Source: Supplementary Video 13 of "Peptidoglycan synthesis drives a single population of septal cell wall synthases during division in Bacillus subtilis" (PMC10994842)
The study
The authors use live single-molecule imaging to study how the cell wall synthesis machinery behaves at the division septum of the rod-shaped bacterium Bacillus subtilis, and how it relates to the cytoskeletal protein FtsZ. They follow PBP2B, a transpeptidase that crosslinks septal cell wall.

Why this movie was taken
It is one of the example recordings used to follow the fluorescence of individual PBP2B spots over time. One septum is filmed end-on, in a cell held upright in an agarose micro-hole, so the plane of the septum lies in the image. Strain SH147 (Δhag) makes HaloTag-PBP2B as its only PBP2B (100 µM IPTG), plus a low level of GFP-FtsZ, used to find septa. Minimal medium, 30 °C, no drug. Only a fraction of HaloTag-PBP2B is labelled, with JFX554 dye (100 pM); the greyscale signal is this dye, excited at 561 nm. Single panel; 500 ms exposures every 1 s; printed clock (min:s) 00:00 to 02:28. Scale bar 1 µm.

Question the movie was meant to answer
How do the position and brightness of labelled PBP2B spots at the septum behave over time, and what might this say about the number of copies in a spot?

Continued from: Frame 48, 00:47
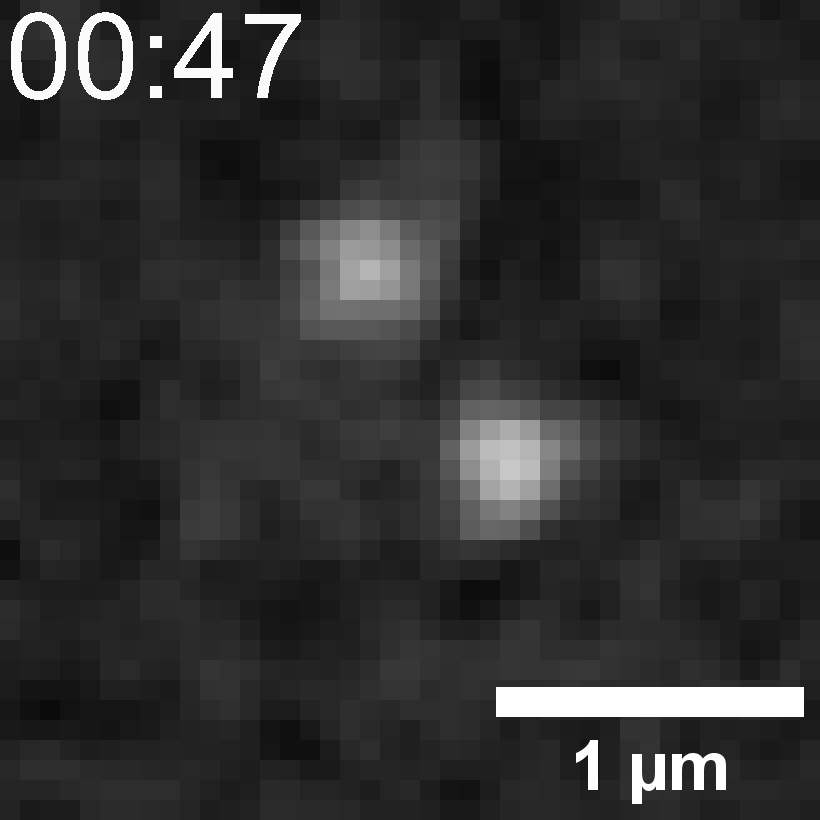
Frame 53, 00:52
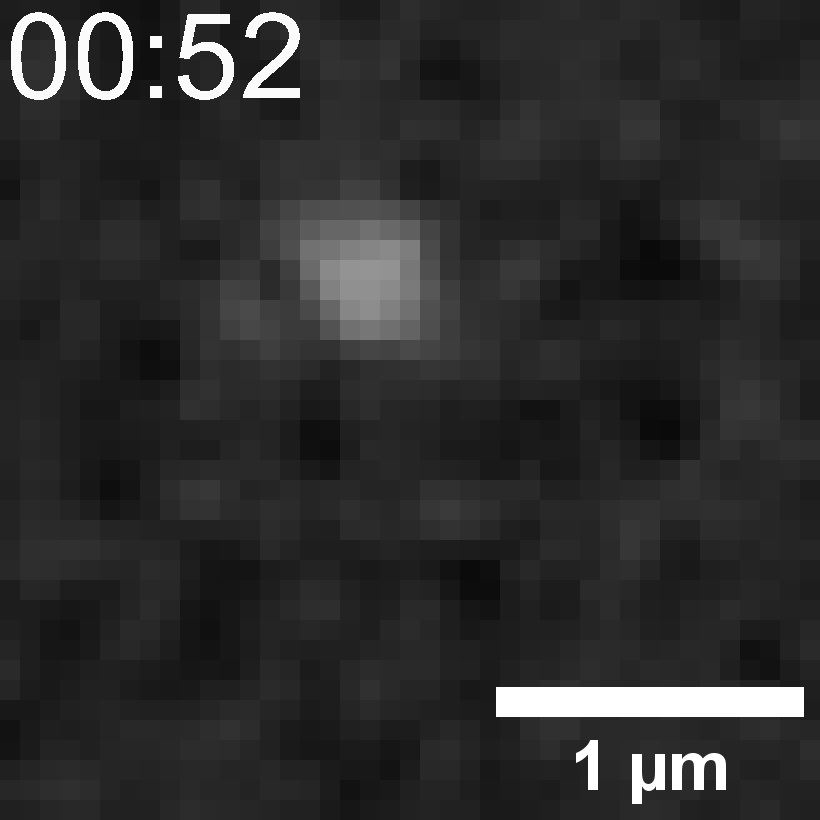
The septum loses the labelled PBP2B signal of its slowly moving middle complex. The spot stays strong through 00:49, softens at 00:50, falls to about half at 00:51 and reaches background at 00:52. The fixed spot remains, though dimmer at 00:52 within its usual range, so a focus change is unlikely.

This drop to background tests copy number at that site. One dye going dark partway through the 00:51 exposure could leave the half-bright remnant, with the 00:50 dip as flicker; two dyes lost in turn would also fit. The lost signal matches the brightness held since 00:28 and that of the fixed spot, so one fluorescent copy was probably left, after at least two before 00:27.

The spot keeps to its slow course along the ring until it fades, some 190 nm from where it stood at 00:12. It did not visibly dart away, so bleaching, a dark state or abrupt release all remain possible. A dye going dark would not stop the complex, and unlabelled or bleached PBP2B may still be moving unseen.

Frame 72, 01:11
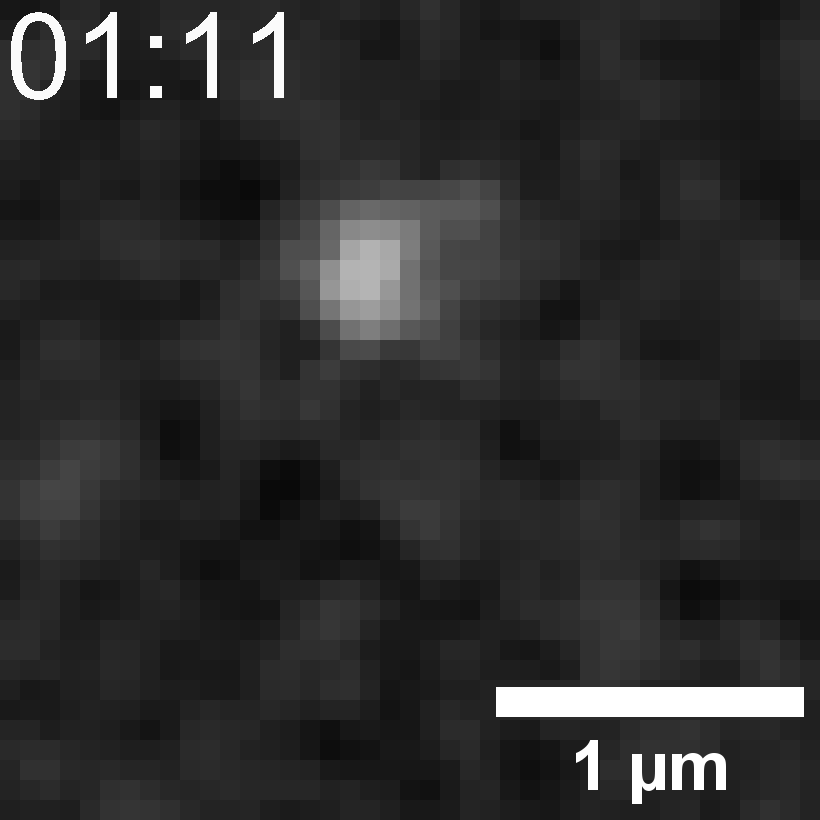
The septum holds its last clear spot of labelled PBP2B in place for these 19 seconds. Its centre stays within about a pixel (65 nm), a net speed below about 4 nm/s, whereas even 20 nm/s would have carried it nearly 400 nm around the ring. This extends the case for PBP2B bound in a stalled or inactive complex, or to septal wall, rather than travelling with active synthesis.

The spot brightens to a peak at 01:05 and then dims again, without settling at a new level. Such a rise and fall fits flicker or small focus changes better than copies joining or leaving. One fluorescent copy would be enough to explain the signal, but more cannot be excluded until it drops. The faint extension to one side at 01:11 could be a passing molecule or noise.

The site lost at 00:52 shows no clear recovery, which favours bleaching or departure over a brief dark state.

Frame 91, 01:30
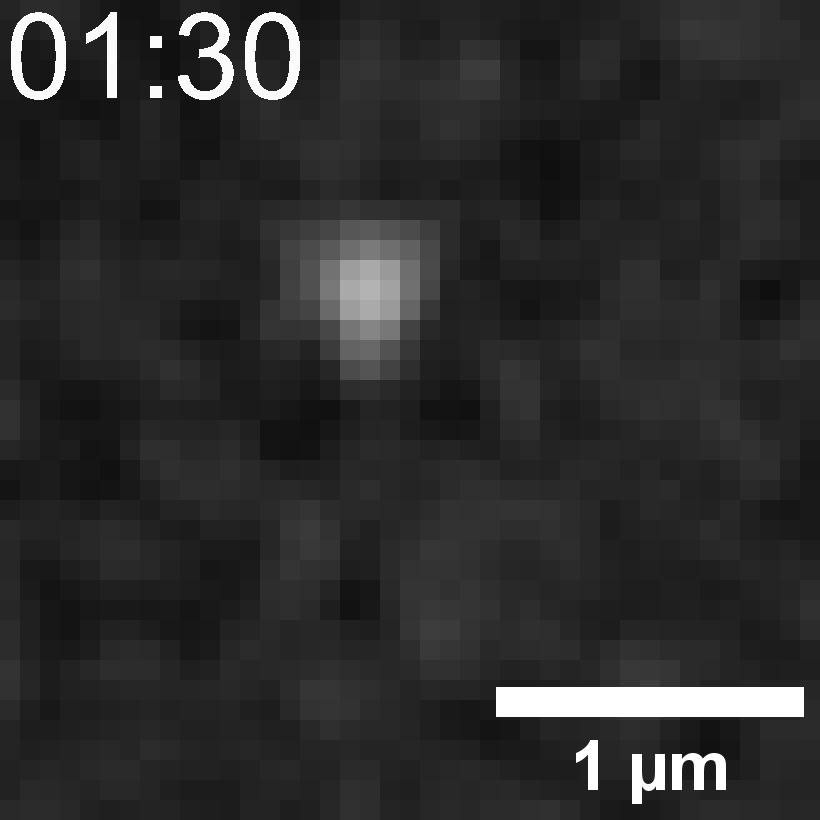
The septum still holds its one clear spot of labelled PBP2B, and nothing has visibly changed in the complex over these 19 seconds. The spot's centre wavers by no more than about a pixel (65 nm) with no consistent direction, so its net speed again stays below about 4 nm/s. It has now been the only clear spot for 38 seconds, during which even 20 nm/s would have carried it about 760 nm, nearly a third of the way around the ring. A long-lived bound state, in a stalled or inactive complex or on septal wall, remains the best explanation.

Its brightness flickers, dipping at 01:17 and 01:27 and recovering, without a lasting step. A single fluorescent copy still suffices, but only a final drop could test this. The faint extension at 01:11 does not persist, so it was noise or a brief visitor, and the other sites show no clear recovery.

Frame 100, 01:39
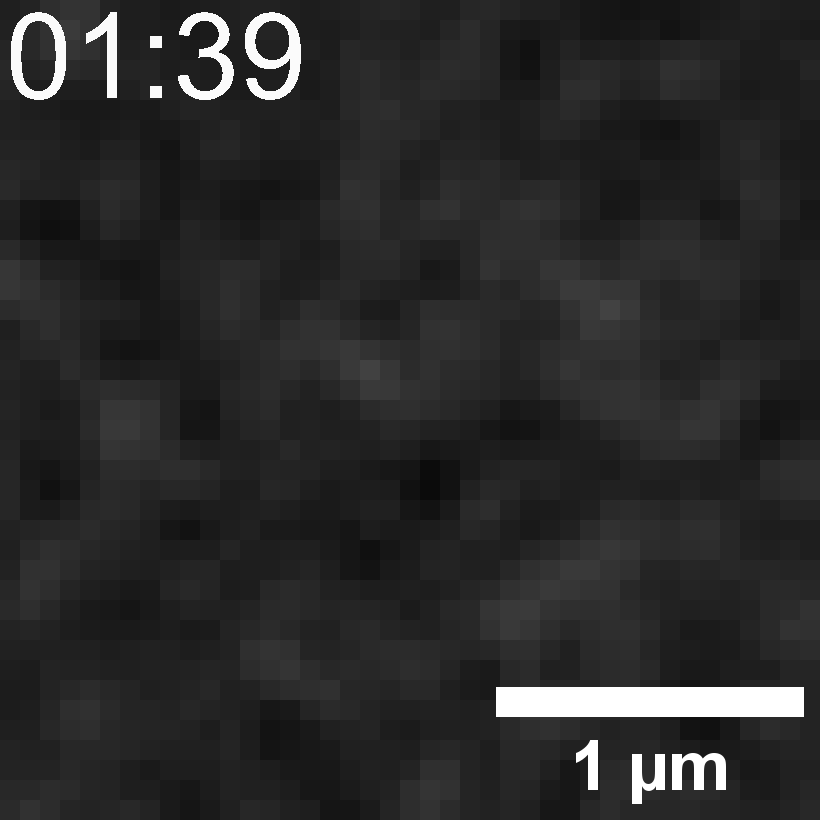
The septum loses its last clear spot of labelled PBP2B. The spot holds its usual flickering level through 01:33, is dimmer at 01:34, and is gone by 01:35, with no clear recovery through 01:39. Its centre stays within about a pixel until it disappears, so PBP2B did not visibly travel away. Bleaching, a longer dark state or abrupt release could each explain the loss; with no other spot left for comparison, a focus change is harder to exclude.

This is the final drop I was waiting for. There is no lasting intermediate level, and the 01:34 dimming, to about two thirds, could be one dye going dark partway through the exposure. The site therefore probably ended with one fluorescent copy, though two lost in quick succession remain possible. If that level is one dye, the much brighter middle spot of 00:12–00:26 held at least two. These are minimum counts: unlabelled or bleached PBP2B, and the septum's synthesis, are invisible here.

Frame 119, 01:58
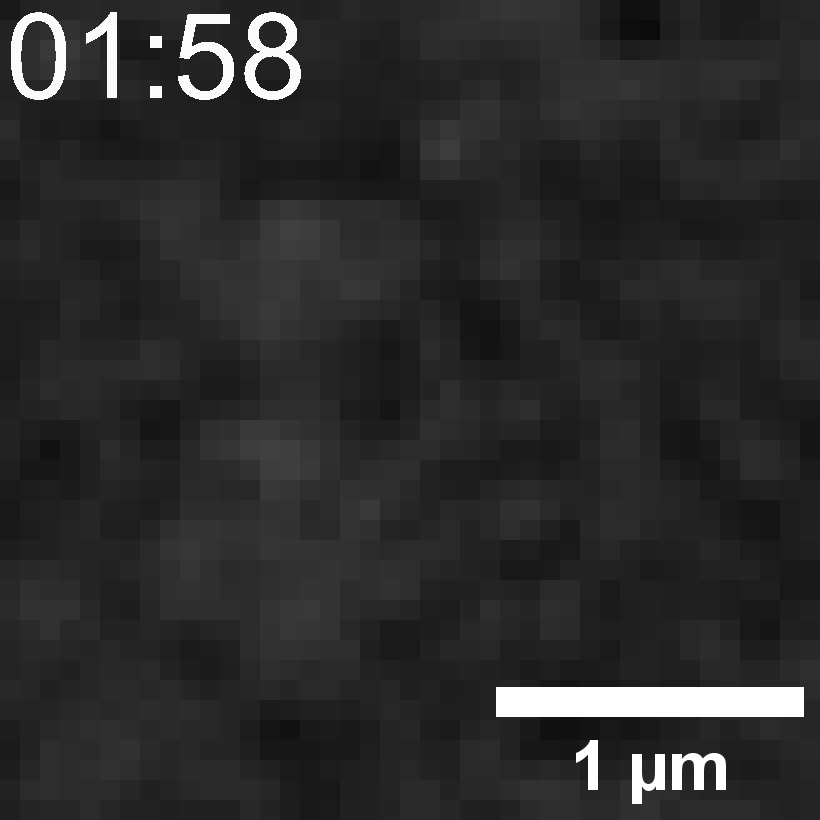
The septum shows no clear labelled PBP2B for these 19 seconds, and none of the earlier sites recovers. The last spot has now been absent for at least 22 seconds, far longer than its earlier flicker, so bleaching or departure of its PBP2B is more likely than a short dark state, though a lasting focus change still cannot be excluded.

Only faint, diffuse patches come and go, as at 01:42 and 01:58. None keeps its place or shape, so they are probably noise or weak cell background, perhaps with some fast-diffusing PBP2B blurred by the exposure. No new labelled copy visibly binds and stays, as one would expect if few fluorescent copies remain in this sparsely labelled cell. The signal now gives a baseline against which the earlier brightness levels can be measured. It does not show an empty or inactive septum, because unlabelled and bleached PBP2B would be just as dark.

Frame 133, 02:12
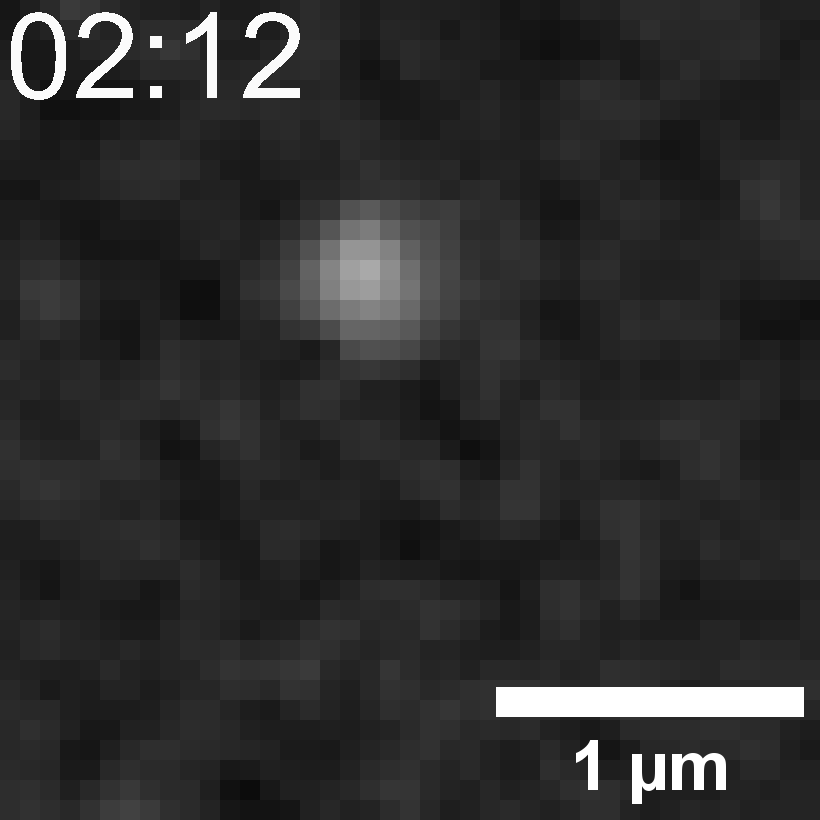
The septum regains a compact spot of labelled PBP2B at 02:11, in the place where its last spot went dark. Through 02:10 the site is at background; within one second a spot appears there, its centre within about 25 nm of the lost spot's average position, and its brightness over these two frames is close to the lost spot's level. No patch builds up to it or travels in along the ring at processive speed. The spot is only about 0.3 µm wide, close to the diffraction limit, so the PBP2B behind it is probably bound or slow, because free membrane diffusion would have blurred it over 500 ms.

The match in place and brightness suggests that one dye on PBP2B that had stayed there returned from a dark state of about 36 seconds. A labelled copy may instead have diffused in, too fast to be imaged, and been captured at the same site. One dye would be enough, but two frames cannot count copies or show whether the binding lasts. The sharp spot shows the focal plane is usable now, which weakens a lasting focus change as the cause of the earlier darkness.

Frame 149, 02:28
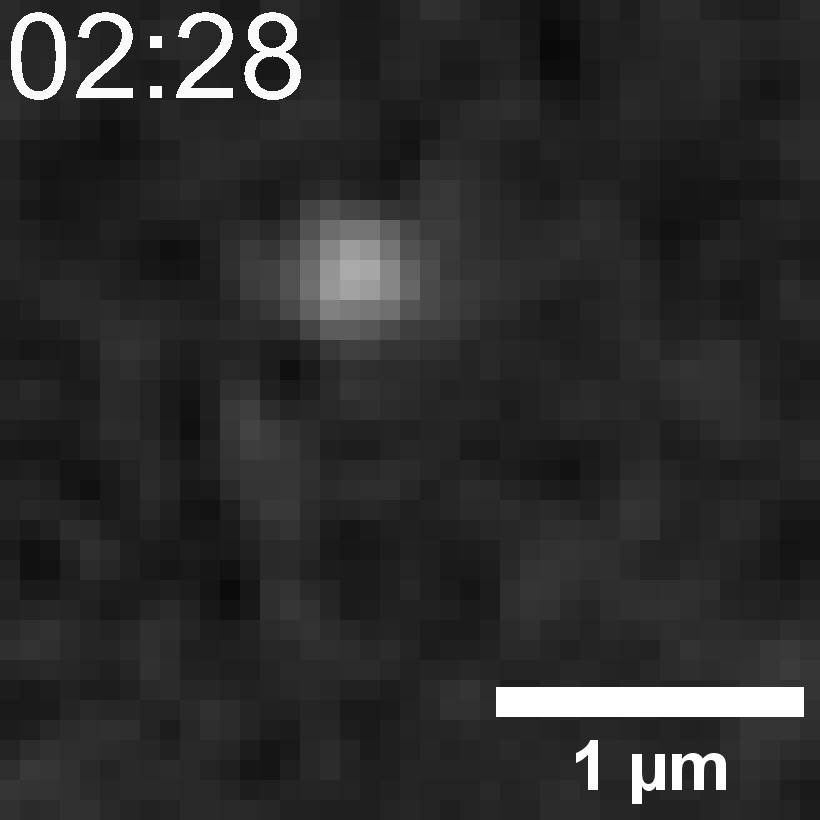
The septum keeps its newly visible PBP2B in place for the 16 seconds to the end of the recording, so the signal at 02:11–02:12 was not a brief visitor. The spot stays compact and its centre wavers by no more than about a pixel (65 nm), giving a net speed below about 4 nm/s; its average position is within about 25 nm of the spot lost at 01:35. Like that broad-patch spot, and unlike the middle complex that crept along the ring, this PBP2B is probably immobile, held in a stalled or inactive complex or on septal wall.

Its brightness is somewhat higher for several seconds around 02:20 and then returns to about its 02:12 level, which fits flicker better than copies joining and leaving. One fluorescent copy is enough to explain it, but the movie ends before a final drop could test this. Recovery from a long dark state and recapture of a labelled copy at the same site both remain possible. If such recovery occurs, some earlier losses need not have been permanent bleaching, and counting steps becomes less certain.

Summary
*Bacillus subtilis* divides by building a cross-wall inward from a ring. FtsZ filaments organise the ring, and PBP2B crosslinks the new peptidoglycan made with FtsW. Sparse labelling shows only some PBP2B.

At 00:00 labelled PBP2B sat at three sites on an arc of a ring about 0.8 µm across. One end of the broad patch faded at 00:09–00:10, and the third site at 00:11. The middle spot brightened sharply at 00:12, then crept along the ring at about 5 nm/s until it disappeared at 00:51–00:52, having travelled about 190 nm. Its brightness halved on the way, at 00:27–00:28. The spot left from the broad patch stayed fixed until it vanished at 01:34–01:35. After about 36 dark seconds a spot returned to the same site at 02:11 and stayed to 02:28.

This septum therefore held immobile PBP2B beside a slowly moving PBP2B complex. Neither synthesis nor FtsZ was visible, so the movie does not show what drove the movement.

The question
Position behaved in two ways. The broad-patch spot moved less than about 1 nm/s, while the middle spot followed the ring steadily, with no change in its distance from the ring's centre. Brightness flickered around levels that ended in abrupt losses. The final loss had no lasting intermediate level, suggesting one fluorescent copy. The middle spot was about two to two and a half times as bright, fell to that single level, and later to background. It moved at about the same pace before and after the first drop (about 4.5 and 5 nm/s). The simplest reading is that at least two labelled copies travelled together in one complex and one went dark on the way. Because few molecules are labelled, the true number may be higher. Clipping prevents an exact count, and bleaching, dark states and release look alike.

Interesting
Halving without a change of pace is the strongest sign of a multi-copy complex. In the paper's Supplementary Video 11 a moving spot also drops in brightness and moves on, whereas PBP2B spots in its penicillin G video stay fixed, within 1 nm/s. Two neighbouring molecules trading brightness could mimic the creep, but would have to do so gradually with a constant sum. Labelling with two dye colours and looking for co-moving spots would test this.

PBP2B signal returns at 02:11 within about 25 nm of the spot lost at 01:35. One dye recovering from a long dark state is a natural explanation; recapture at the same site is another. In the penicillin G video a lost spot also reappears close to its old site after more than a minute and a half. Immobilised JFX554-labelled protein would show how often such dark states occur. If common, they would weaken counting by bleaching steps.

The middle site gains signal at 00:11–00:12 just as the third site goes dark, and its steady movement is clear only afterwards. A newly arrived copy joining a resident complex, reactivated dyes or chance could explain it. Confidence is low; many septa should be checked for such pairing.

